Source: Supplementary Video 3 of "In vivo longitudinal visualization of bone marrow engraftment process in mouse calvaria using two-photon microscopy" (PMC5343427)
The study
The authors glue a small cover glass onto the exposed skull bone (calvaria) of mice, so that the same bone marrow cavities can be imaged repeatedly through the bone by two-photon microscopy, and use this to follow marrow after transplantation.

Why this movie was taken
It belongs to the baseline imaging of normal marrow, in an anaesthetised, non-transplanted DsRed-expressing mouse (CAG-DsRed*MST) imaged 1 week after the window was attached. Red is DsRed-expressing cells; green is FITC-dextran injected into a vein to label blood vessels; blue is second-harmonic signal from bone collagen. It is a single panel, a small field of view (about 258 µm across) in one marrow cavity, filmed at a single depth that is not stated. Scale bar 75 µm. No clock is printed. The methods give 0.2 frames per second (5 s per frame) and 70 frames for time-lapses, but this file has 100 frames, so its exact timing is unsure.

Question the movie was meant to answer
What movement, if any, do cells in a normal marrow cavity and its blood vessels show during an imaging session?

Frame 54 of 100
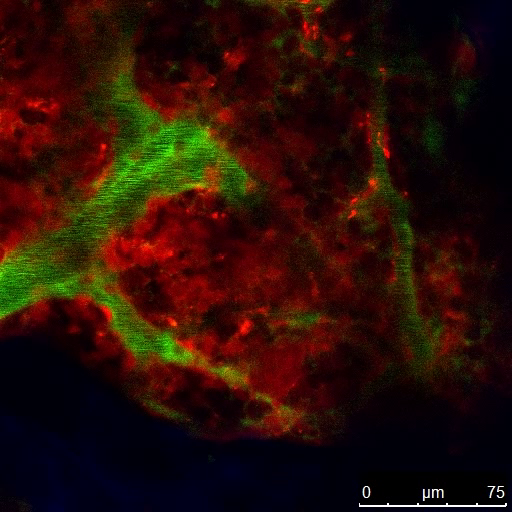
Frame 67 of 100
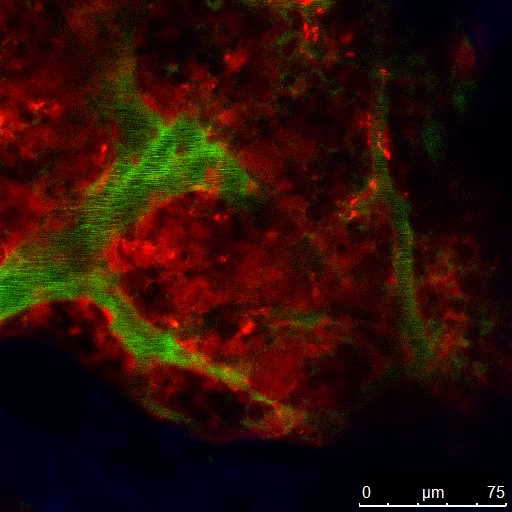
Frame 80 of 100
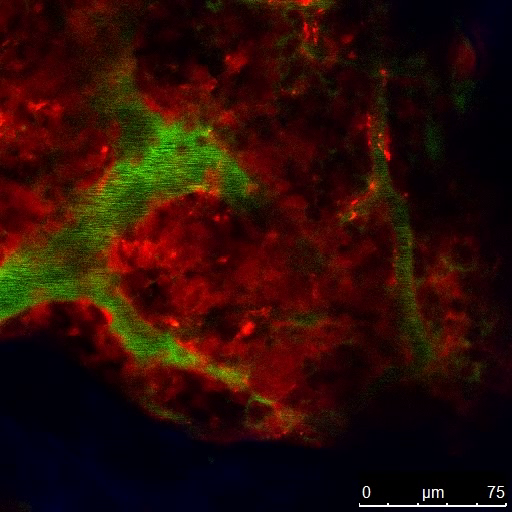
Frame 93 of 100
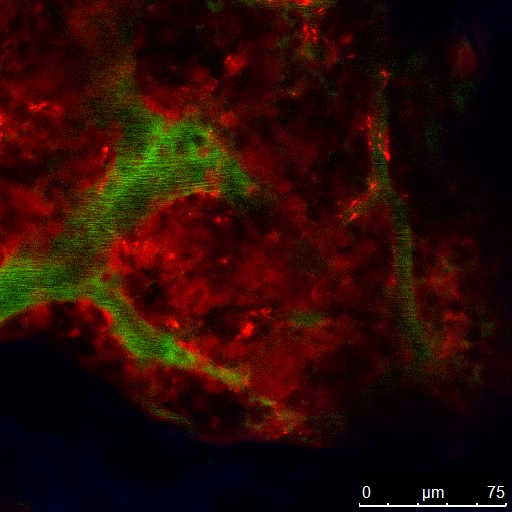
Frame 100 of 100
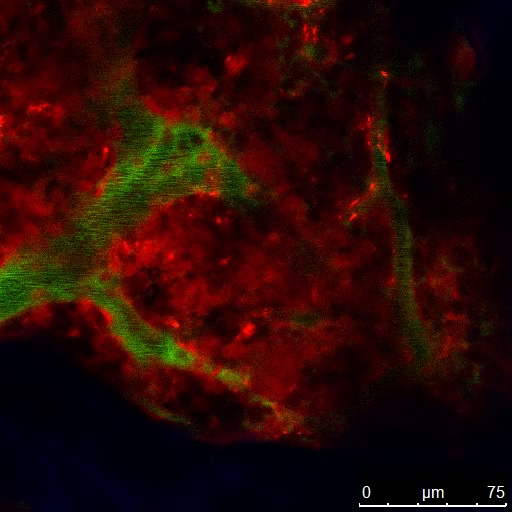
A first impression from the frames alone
A second DsRed-low cell emerges from the wall into the lumen and closes on the first held cell. Seen: a notch in the wall at about frames 67-70 becomes a round dextran-excluding profile by frames 76-80, with a rim of plasma between it and the wall. Its spacing to the long-held cell then falls from about 11 to 7 µm by frame 100, and the pair is very clear at frames 94-100. Inference: this could be the last stage of a marrow cell entering the blood, a crawling leukocyte rounding up, or the start of a small cell-cell cluster. The two cells approach each other while flow continues, which passive washout does not predict. Slow focal drift that uncovers a wall cell remains a strong alternative.

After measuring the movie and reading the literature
A cell leaves the marrow vessel wall
In one mouse, one round cell moved from the wall of a bone-marrow blood vessel about 6 µm into the bloodstream and stayed there for the rest of the movie, but whether it crossed the wall from the marrow or was already inside the vessel could not be tested.

Three deciding tests cannot be run on this file: there is no endothelial label or depth series to show wall crossing, no lineage label to name the cell, and no stated scan direction to fix flow. What follows rests on one cell in one mouse.

The first reader saw a second dark cell come out of a sinusoid wall and close on a cell already held in the lumen. The movement is real. After registration, a dark body is level with the wall until about frame 66, a notch at 67-69, a necked bud at 70-73, and then round with plasma around it to the last frame. Its centre goes from level with two red wall spots at frame 65 to 5.0 µm into the lumen by frame 79 and 6.4 µm by frame 100, while the red wall band stays within about 1 µm.

Focus is the main artefact. The marrow pattern changes over 35 frames about as much as over 4 µm of depth in the normal z-stack, steadily throughout. The fast phase would then allow little more than 1 µm of depth against 5 µm of sideways travel. Three findings weaken this: sideways drift quickens around frames 60-80, plasma brightens by 0.21 at the vacated spot but also by 0.05-0.11 at the three nearest of seven control positions, and one nearby wall edge retreats about 2.5 µm. Drift alone is unlikely, about 15%, but not excluded.

The cause is untested. Starting level with the wall, the neck and the filled gap fit a marrow cell finishing its entry into blood (about 40%). They fit as well a leukocyte already inside that rounded up and crawled (about 42%). The start point is uncertain before frame 67, and no travelling gap in the red wall was found.

Spacing falls from 11.5 to 8.1 µm; the emerging cell supplies about four fifths of the sideways closing. Seven of eight detected smears share one tilt, which suggests it creeps downstream if the scan is top-down. The held cell's small opposite move does not fit pure washout, but one pair cannot show attraction or clustering.

No clear repeat was seen in 0 of 3 transplanted-mouse time-lapses, sampled by eye. The paper says only that cells migrate along vessel walls here. Nearest is skull-marrow neutrophil intravasation filmed after G-CSF, with none perceived unstimulated. What is left as new is one possible, unproven, unstimulated event with the cell then held.

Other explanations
1. Luminal crawling or rounding of a cell already inside, about 42%: fits every frame; cannot be excluded.
2. Focal drift uncovering a static cell, about 15%. For: real focal change, with 35-frame-lag correlation 0.955-0.967 resembling about 4 µm of depth in Video 2 (different cavity, upper bound); lateral drift quickens at about 60-80; neighbouring wall positions brighten and one edge retreats. Against: the depth-like decorrelation is steady at all five starts; frames 67-79 allow about 1.4 µm of depth against about 5 µm in-plane; the red wall moves 1 µm or less. A body lying almost parallel to the plane could still mimic it.
3. A passing cell that snagged here, about 3%: red cells pass near the site at frames 61, 65 and 66, but the dark body is followed continuously from the notch.
4. Noise, repeated frames or compression: excluded; present over about 30 consecutive frames, no duplicate frames.
5. Active attraction or cluster formation: not supported, not excluded (n = 1 pair).

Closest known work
NEAREST: PMC9816424 (opened): skull-marrow window, Lyz2-eGFP mice; neutrophil intravasation into marrow vessels seen and counted 2-4 h after G-CSF; no mobilisation perceived in unstimulated mice. Same: live marrow-to-blood entry in skull. Left as new: one possible, unproven event in an unstimulated mouse, and the cell then held near the exit point.
PMC5343427 (source, opened): cells migrating along vessel walls in this same movie; no emergence.
PMC12625855 (opened): spontaneous transmigration of LysM-EGFP cells across marrow sinusoids with labelled walls; mainly described as entry into marrow, the opposite direction.
PMC2823786 (opened): immature B cells enter sinusoids and are kept there briefly before joining the blood; by cytometry, not live single cells.
PMC5735140 (opened): mentions constant cell egress in marrow; no matching event in passages read.
PMC6211653 (abstract only): megakaryocyte protrusions entering sinusoids; this body, about 6 µm, is far too small to be a megakaryocyte.

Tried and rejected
Focal drift as the whole story: disfavoured, not excluded. Passing-cell snag: disfavoured by frame-by-frame tracing. A travelling gap in the red wall band, which would have supported crossing: looked for, not resolved. Per-frame wall-spot fitting: unstable from frame 69 and in some earlier frames, so a fixed line from frames 63-66 was used. Edge position on the leftmost normal: too noisy. Cell-cell attraction: not needed.

